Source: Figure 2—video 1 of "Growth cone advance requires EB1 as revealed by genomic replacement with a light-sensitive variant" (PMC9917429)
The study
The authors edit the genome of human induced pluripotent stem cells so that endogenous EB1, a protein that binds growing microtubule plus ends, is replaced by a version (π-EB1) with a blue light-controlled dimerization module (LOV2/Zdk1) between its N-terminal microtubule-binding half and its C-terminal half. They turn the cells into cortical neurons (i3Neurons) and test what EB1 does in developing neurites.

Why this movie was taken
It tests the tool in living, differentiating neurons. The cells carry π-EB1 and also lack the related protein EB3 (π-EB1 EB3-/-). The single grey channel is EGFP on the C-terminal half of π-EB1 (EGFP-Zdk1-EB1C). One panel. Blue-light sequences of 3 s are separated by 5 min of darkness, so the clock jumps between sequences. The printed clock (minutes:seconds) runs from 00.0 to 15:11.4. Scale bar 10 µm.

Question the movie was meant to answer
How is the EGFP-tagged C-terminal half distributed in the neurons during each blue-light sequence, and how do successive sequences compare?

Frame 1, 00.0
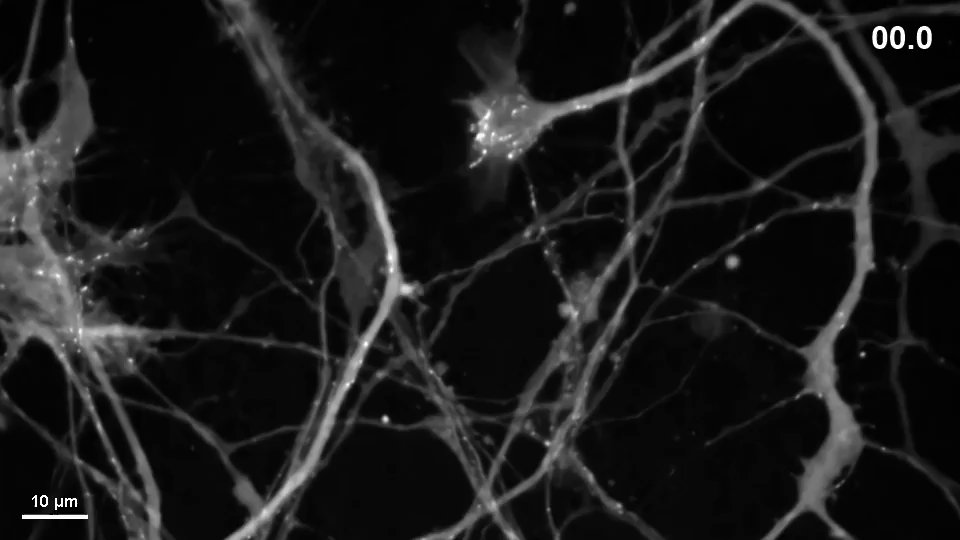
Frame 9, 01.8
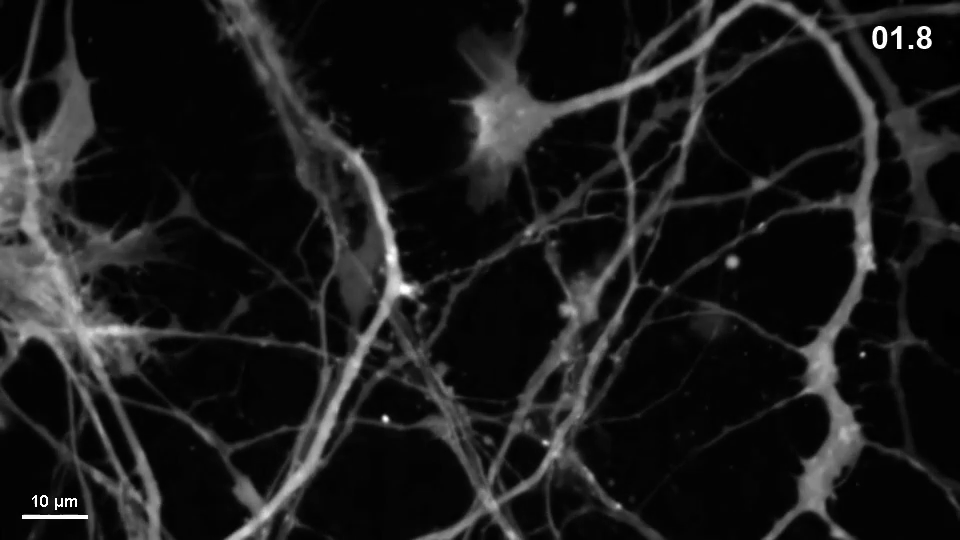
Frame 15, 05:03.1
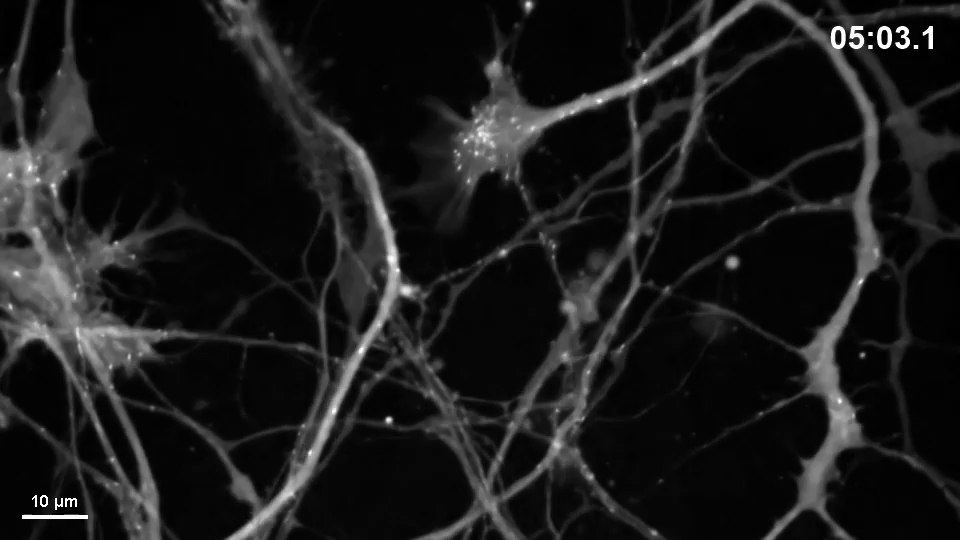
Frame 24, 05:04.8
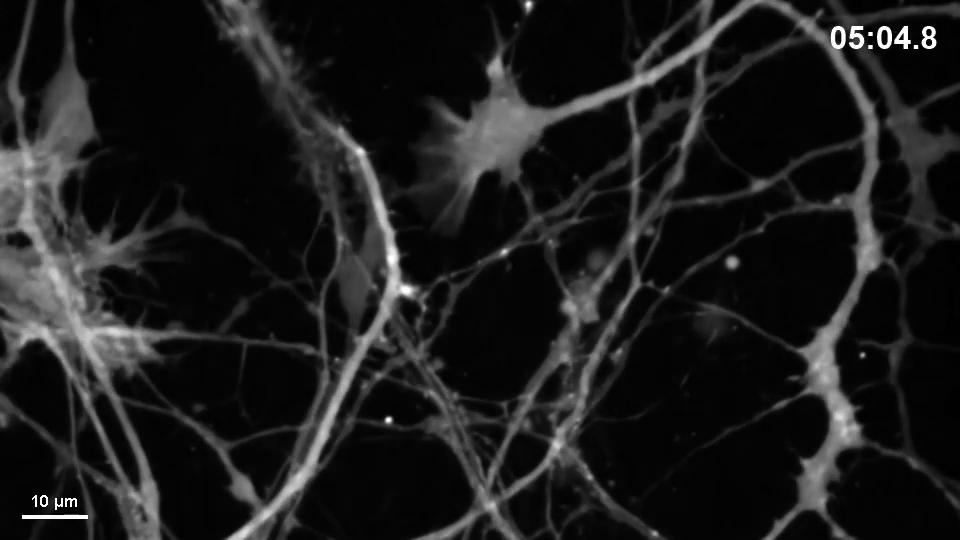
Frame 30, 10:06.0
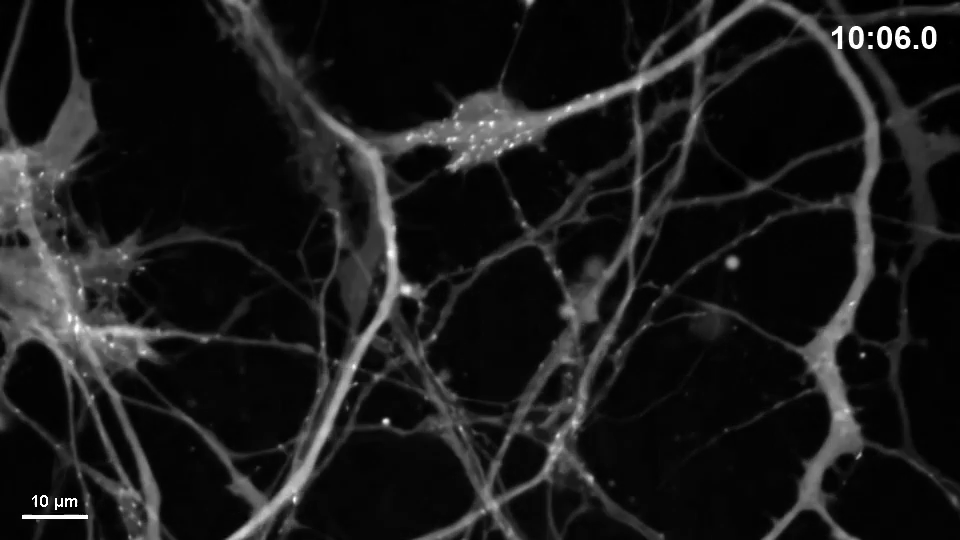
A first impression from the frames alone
The growth cone makes contact and the neighbour's smooth curve becomes a sharp three-way corner. Seen: the neighbour is already gently curved before contact. It is joined by a narrow extension at 10:06.0, and by 15:08.9 it has a distinct corner with straighter segments on either side, shifted toward the growth cone while distant stretches stay put. Three roughly straight arms now meet, as lines under tension can. Inference: the growth cone adheres and pulls, or the neurites begin to zipper, so a growth cone may reshape an established neurite within minutes. The corner holds through about 2 s of EB1 splitting, so its short-term upkeep does not need EB1's C-terminal half. Force is not measured.

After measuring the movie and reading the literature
A neurite bends where a growth cone attaches
In one filmed encounter, a thin process of a human neuron shifted about 3 micrometres towards another neuron's moving tip over 15 minutes and its gentle curve became a three-way corner where they met, as expected if sticky, taut processes pull on each other, though no force was measured.

First, what was not tested: no recoil after cutting, no force, no unedited control contact, no 3D view. The claim rests on one contact in this movie, at four time points, plus one similar growth-cone arrival among four other movies.

The corner is real. A growth cone crosses the gap to a curved neighbouring neurite, and by the last light sequence the neighbour is bent where they meet. At the contact height it has shifted about 3 um towards the growth cone, while stretches 10 um or more below moved less than 0.5 um. The bend doubles from about 20 to 40 degrees, and the adjacent arms become straighter. The side facing away moves as well, so this is not growth-cone fluorescence over a still neurite. Drift is far too small.

The timing goes partly against the first reading. A filopodial bridge already reaches the neighbour at 05:03 and probably at 00:00. Yet the first micrometre of movement, in the upper segment by 05:03, is not at that bridge, and a nearby flat process moves too. Some reshaping therefore began without a visible pull. A few other structures in the field also move 1.4-2.2 um per interval. What is particular here is the kink at the contact.

The best reading is adhesion followed by lateral pull or early zippering of taut neurites. In the final frames the growth-cone shaft points within 7 degrees of the corner's bisector, but it was about 19 degrees off five minutes earlier and is not straight. The neighbour's length changes only about 1%. Who pulls is unresolved.

The paper's phase-contrast movie of the same genotype in darkness gives one partial replicate: a neurite's turn rises from about 24-27 to 44-51 degrees when a growth cone reaches it and relaxes to 20-26 degrees afterwards. Blue light is therefore not required for such a kink. But there the neighbour protrudes first, and later kinks appear without a clear growth-cone arrival, which favours general adhesion and zippering. Three other movies sampled had no such contact.

That the corner's upkeep does not need EB1's C-terminal half is not shown: about 2.5 s of light is too short, since the paper scores microtubule shortening at 20 s and retraction over minutes.

The source text and the figures opened do not report the event. The physics is known: tension-balanced axon zippers, and shaft protrusions that attach to and pull nearby axons, are in PMC5478281. What remains new is only the growth-cone contact in human neurons, twice seen, mechanism untested. Modest interest.

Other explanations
1. The neighbour moves by itself (rearranging with the flat process on its left) and the growth cone merely arrives; about 18% for the whole effect, and the likelier account of the first 1 um. For: the upper segment moved before broad contact and away from the bridge, and the adjoining left process moved about 1.5 um too. Against: the later shift is greatest around the contact and a kink forms there.
2. Zippering without active growth-cone pull: about 32%, counted inside the 72% above because four time points cannot separate it. For: strands of the growth cone come to lie along the neighbour's lower arm; kinks form and slide in Fig 1-video 2 without a clear growth-cone arrival. Against: here the contact is made by a growth cone.
3. Overlap in projection without adhesion; about 4%. Against: the far edge moves about 19 px (2.9 um) at the contact height.
4. Drift, focus or display artefact; about 1%. Against: a check.
5. Caused by blue light or EB1 splitting; about 5%. Against: the shape is constant during light and changes between sequences, and one like event occurs in darkness. There is no unedited control with a contact, so a role of the edited genotype is not excluded.

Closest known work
Nearest: PMC5478281 (opened in passages). Mouse olfactory axons zipper and unzipper; vertices move at about 1 um/min to an equilibrium set by adhesion against tension; an axon deflected into a V is used to measure tension; thin lateral protrusions on shafts 'can attach to nearby axons and pull on them'. Same: three-way vertices, movement within minutes, attachment and pull. Different: shaft-shaft contacts without direct growth cone involvement. Left as new: only that the contact is made by a growth cone in human i3Neurons, n = 1 here plus 1 in Fig 1-video 2.
PMC4584967 (opened in passages): review; growth cones generate traction, and Bray 1979 used neurite outlines to infer that growth cones pull their own neurites. Different: not a neighbour.
PMC4624864 (found, not opened): growth cone traction stresses.
PMC5855093 (found, not opened): contact-triggered fasciculation and repulsion.

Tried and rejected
Drift and regional shift: too small. Growth-cone glare over a stationary neighbour: rejected by the left-edge measure. Optical flow as a whole-field control: went partly against uniqueness, since 1% of other structures move 1.4-2.2 um per interval; it is also unreliable on the growth cone. Force balance: roughly consistent in the last frames, about 19 degrees off in frame 44, and not a test of cause. Phase-movie traces in frames 31-35 partly follow the growth cone's own process, so the 70-87 degree values are not used; outside the kinks the largest turn lies elsewhere on the curve, so the baseline is an upper bound.

